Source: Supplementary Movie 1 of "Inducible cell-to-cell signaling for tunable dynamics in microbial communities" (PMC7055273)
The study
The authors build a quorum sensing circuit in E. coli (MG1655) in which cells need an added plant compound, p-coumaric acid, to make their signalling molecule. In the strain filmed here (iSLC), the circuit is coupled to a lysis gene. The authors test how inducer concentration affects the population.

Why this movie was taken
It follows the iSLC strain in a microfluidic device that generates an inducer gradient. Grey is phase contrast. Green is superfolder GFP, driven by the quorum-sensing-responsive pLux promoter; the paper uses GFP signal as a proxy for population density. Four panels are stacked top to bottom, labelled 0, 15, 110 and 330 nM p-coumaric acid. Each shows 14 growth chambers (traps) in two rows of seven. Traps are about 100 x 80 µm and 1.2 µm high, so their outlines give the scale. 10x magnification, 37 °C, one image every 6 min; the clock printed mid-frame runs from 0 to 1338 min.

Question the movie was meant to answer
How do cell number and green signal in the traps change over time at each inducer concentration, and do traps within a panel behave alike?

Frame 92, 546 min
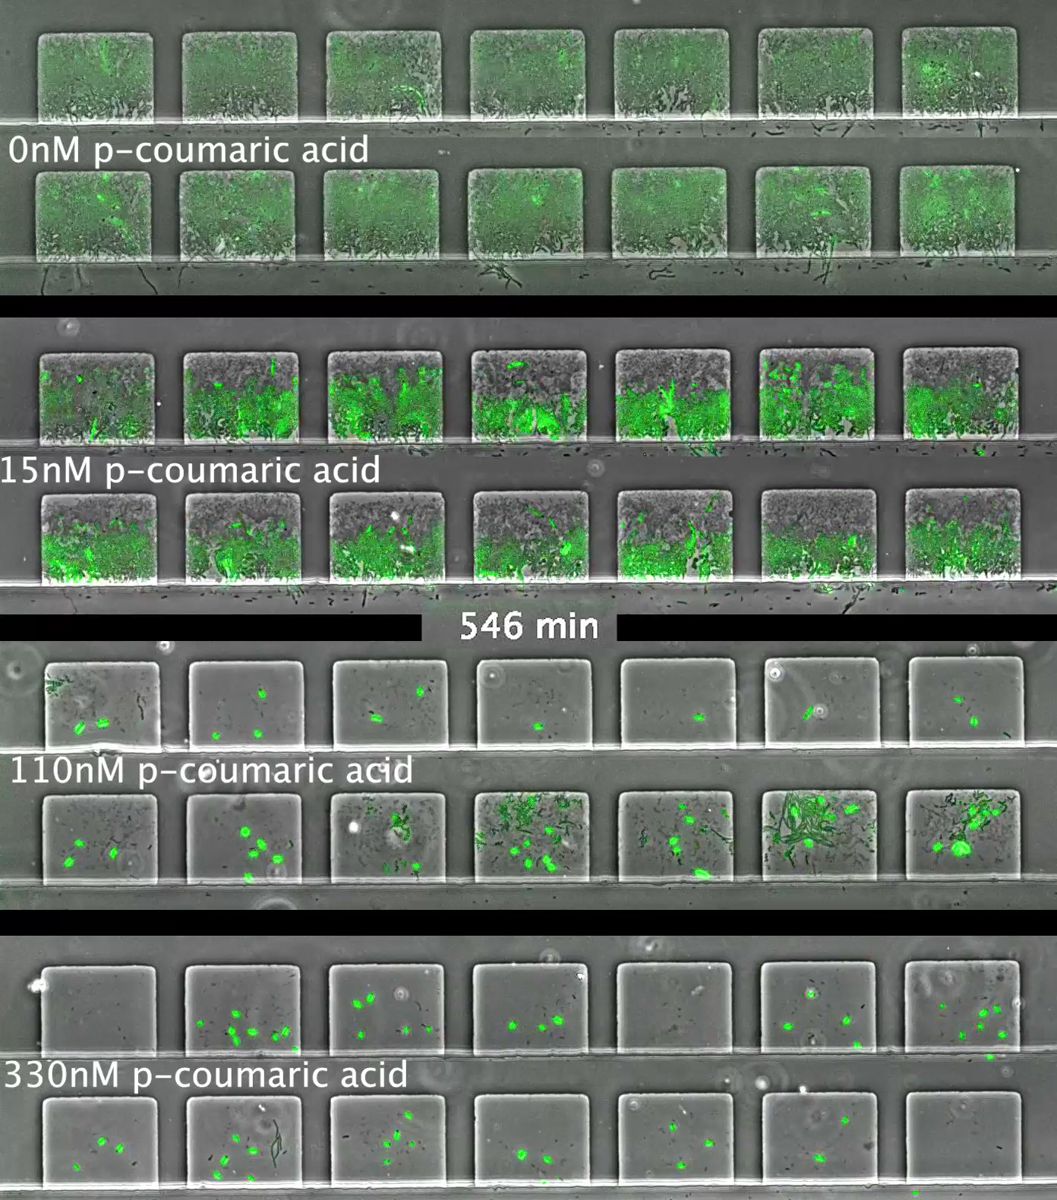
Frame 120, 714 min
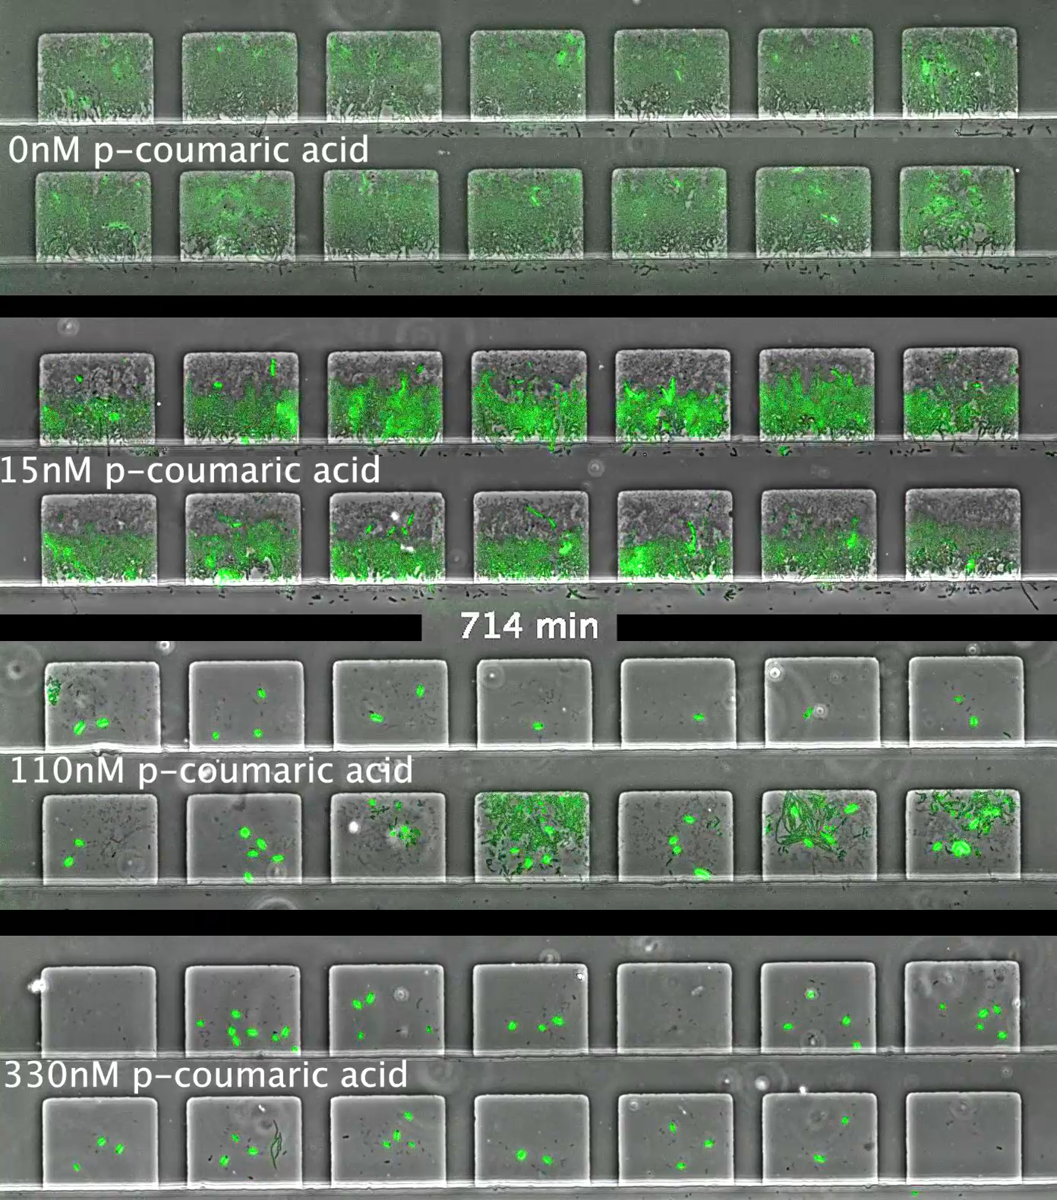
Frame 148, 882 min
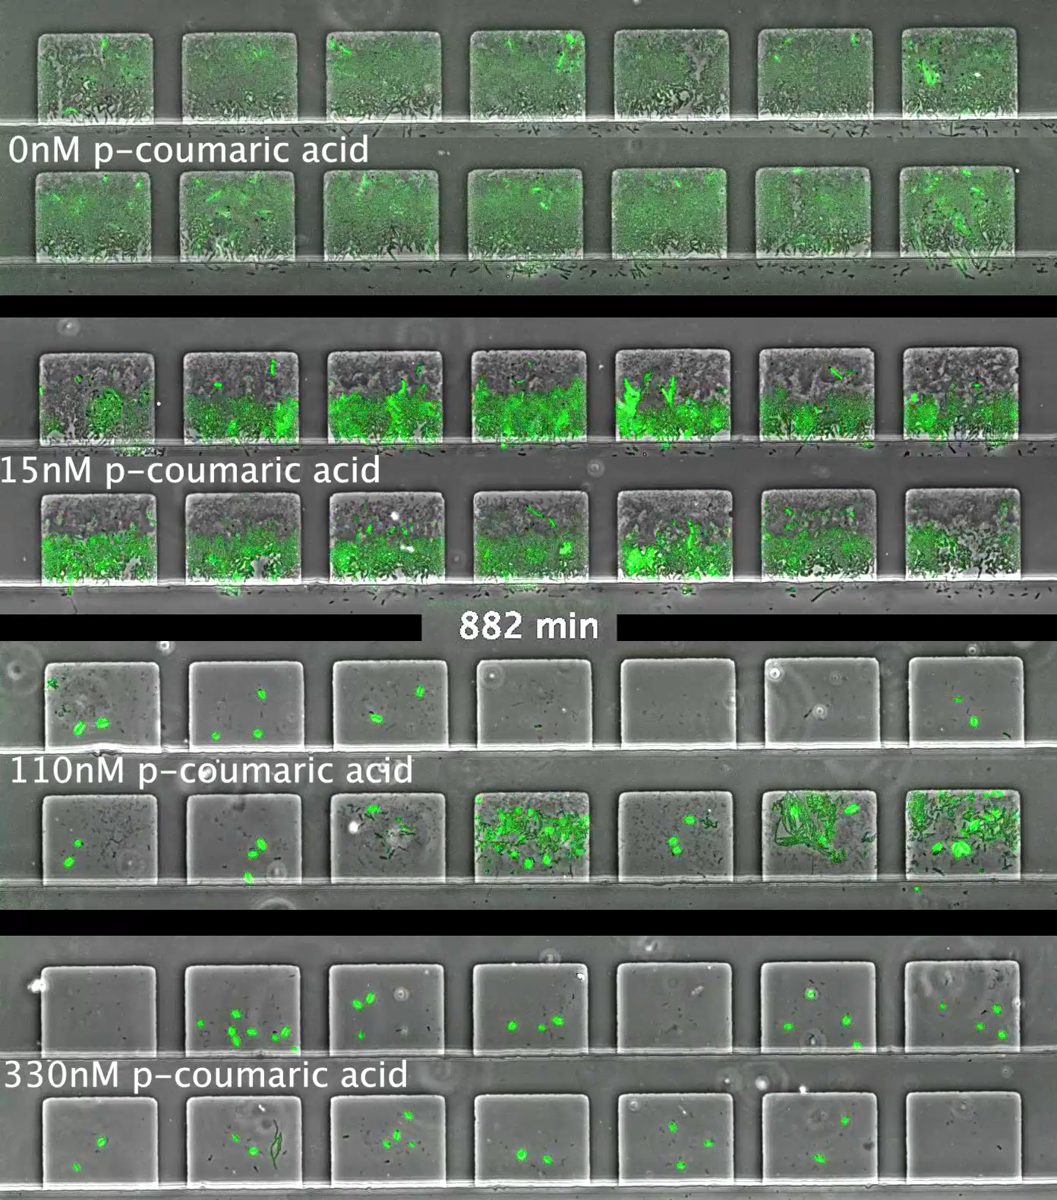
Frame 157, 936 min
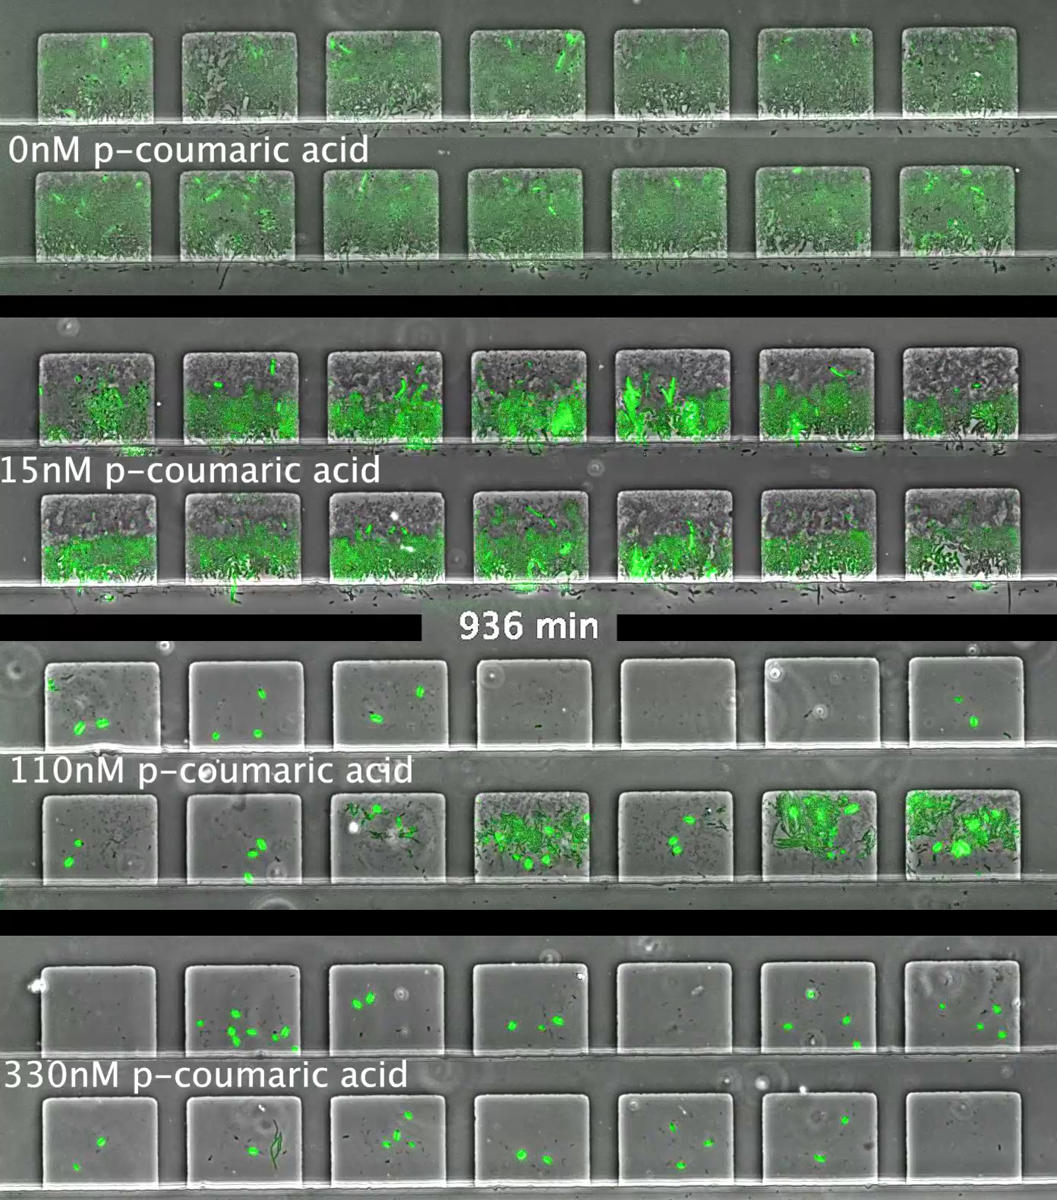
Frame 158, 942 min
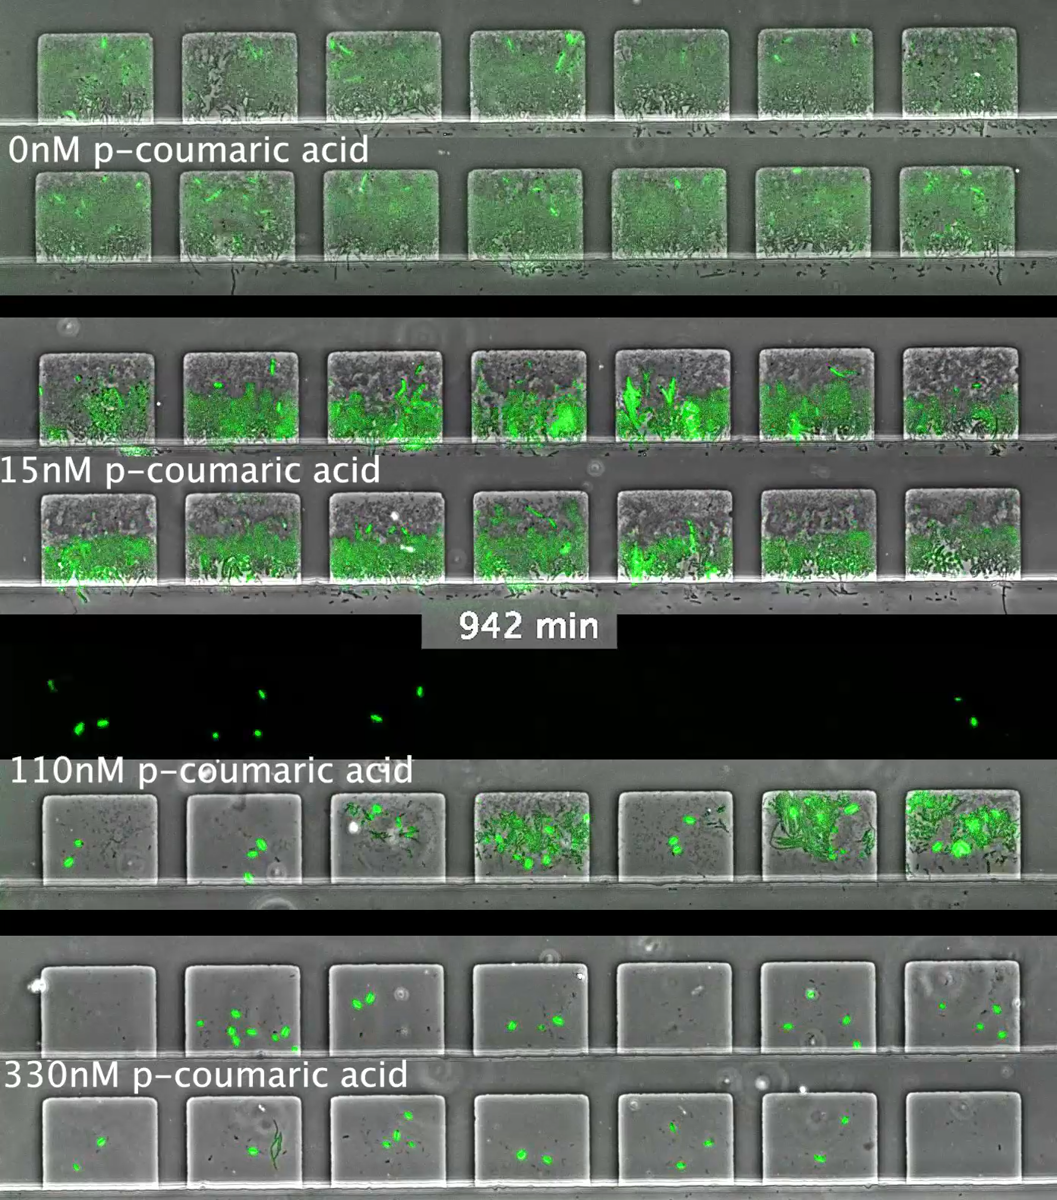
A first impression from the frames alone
A handful of cells appears to repeat grow, brighten and die cycles. Seen: a tiny group at the deep side persists after the early collapse, breaks up after 714 min, re-forms, loses sfGFP near 942-948 min, is rebuilt by about 1020-1116 min from what looks like a dim rod, becomes bright and rounded, then vanishes by about 1250 min. Known: a quorum circuit should need a crowd, although cells also sense signal they make themselves. Inference: with abundant precursor, self-signalling or purely intracellular circuit dynamics may run the lysis cycle in very few cells, so no quorum would be needed.

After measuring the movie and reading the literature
A few bacteria repeatedly regrow, glow and disappear
In 1 of 14 chambers at a dose meant to kill everyone, a small patch of engineered bacteria went through three rounds of regrowing, turning bright and disappearing before it died out, and twice the next patch grew from dim cells left beside the bright ones.

Untested first: no lineage tracking at high magnification, signal measurement, isolated-cell test or synthase-deleted strain is available, so the cause of these events cannot be settled from the movie.

The strain makes its signal only when p-coumaric acid is supplied, and the signal switches on sfGFP and a lysis protein. At 110 nM most cells die within hours. In 1 of 14 traps I traced a small patch in the deep left corner through three rounds. Green is almost absent at 498 min, peaks at 714 min, falls by 810 min, peaks again at 906-930 min, falls by 954 min, peaks highest at 1170 min and is gone at 1266 min. A blank transmitted-light frame at 942 min is a file fault; two reference cells stay level across it.

In 2 of 2 handovers, dim cells already beside the dying bright ones grew into the next group. Where the second founder came from before 882 min is not seen. One rod was measured: it stayed dim in 9 of 9 frames next to a bright cluster. Loss was stepwise in 2 of 3 rounds. The second round ended nearly at once, which a shared local signal or a washout would also explain.

Repetition is thin. No other movie shows full rounds (0 of 3). Movie 2, one trap at 60x, shows single cells turning green and round beside dark rods, down to a handful before extinction, with no rebuild. Lower trap 3 has small clusters that come and go, untracked. At 330 nM, 0 of 14 traps regrow comparably.

The reader's idea that no crowd is needed is already in the source paper, which reports a density-independent ON state and lysis regardless of density. Fig. 2e and Supplementary Fig. 4 plot survival in a few 110 nM traps. What they do not show is a small patch refounding itself; the model predicts one lysis event and extinction. My best reading (about 55%) is scattered firing of single cells or tiny clones. Local clustered quorum, modelled in PMC2887461, remains a serious rival, and leaky expression is weakly tested. Three rounds with no clean period are not an oscillator, although that measure was also weak on the known 15 nM oscillation.

The observation is real, its mechanism unproven, and most of its logic expected. What is left as new is one traced case of a lineage outlasting a kill dose by firing out of step.

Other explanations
1. Local clustered quorum (about 25%): packed siblings reach threshold together. For: groups brighten as they grow, round 2 was lost nearly at once, and a model shows clustering lowers the switching size (PMC2887461). Against: the rod dim in 9 of 9 frames, unless its response is delayed; stepwise loss in 2 of 3 rounds.

2. Leaky or noisy lysis-gene expression without signal (about 12%). For: the paper reports lysis at zero inducer from leaky pLux with RpaR alone. Against: brightness rises with each group at 110 nM. I did not measure 0 nM brightness, and panels may be scaled differently, so this is weakly tested.

3. New arrivals from elsewhere in the trap or channel. For: dark cells drift through at 738-810 min; the rod's origin before 882 min is unseen. Against: both founders are already in place and stay visible while rebuilding. This bears on founders, not on firing.

4. Washout rather than lysis. Possible for the abrupt end of round 2, where only a small remnant stayed. In round 3 pieces vanish in place while nearby marks stay (by eye).

5. Escape mutants. Unlikely in this trap, where descendants brighten and disappear again; not tested in lower traps 4, 6 and 7.

6. Focus, bleaching or file fault: not supported (steady reference cells).

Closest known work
Nearest opened: PMC7055273 (source; text, Fig. 2 and Supplementary Fig. 4). Same: density-independent activation and lysis at this dose, and a few surviving traps. Differs: one lysis event then extinction; no few-cell rounds or dim founders described.

PMC2887461 (opened in passages). Same: switching depends on local clustering and confinement. Differs: simulation, no lysis, no rounds.

Abstract openings only, not opened: PMC4309448, signals of this class acting mainly on the producing cell in Pseudomonas putida biofilms; PMC2982848, uneven single-cell response in Vibrio fischeri; PMC4353708, uneven single-cell expression of a lysis operon in E. coli; PMC11411163, escape in lysis-driven E. coli.

Left as new: one traced example of three rounds in a small patch, refounded from dim neighbours, in a dose described as lethal. Five searches found no report of this; the search is limited to titles and abstracts.

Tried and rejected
Focus, exposure or bleaching at 942 min: not supported. Duplicate frames: none. Regular period: not supported in this trap; lower trap 3 gave weak peaks at 180 and 372 min (0.38, 0.21), and most 15 nM traps were also weak, so this measure does not recover the paper's known oscillation well and its negative result is not strong. Whole-trap green as a cell-number proxy: rejected, because a few long-lived green cells dominate it in many traps. Earlier wording withdrawn: that loss was individual in every round (it was stepwise in 2 of 3), and a comparison with 0 nM brightness that was not measured. Wrong trap row in the first crop, unused. Two scripts failed and were redone.

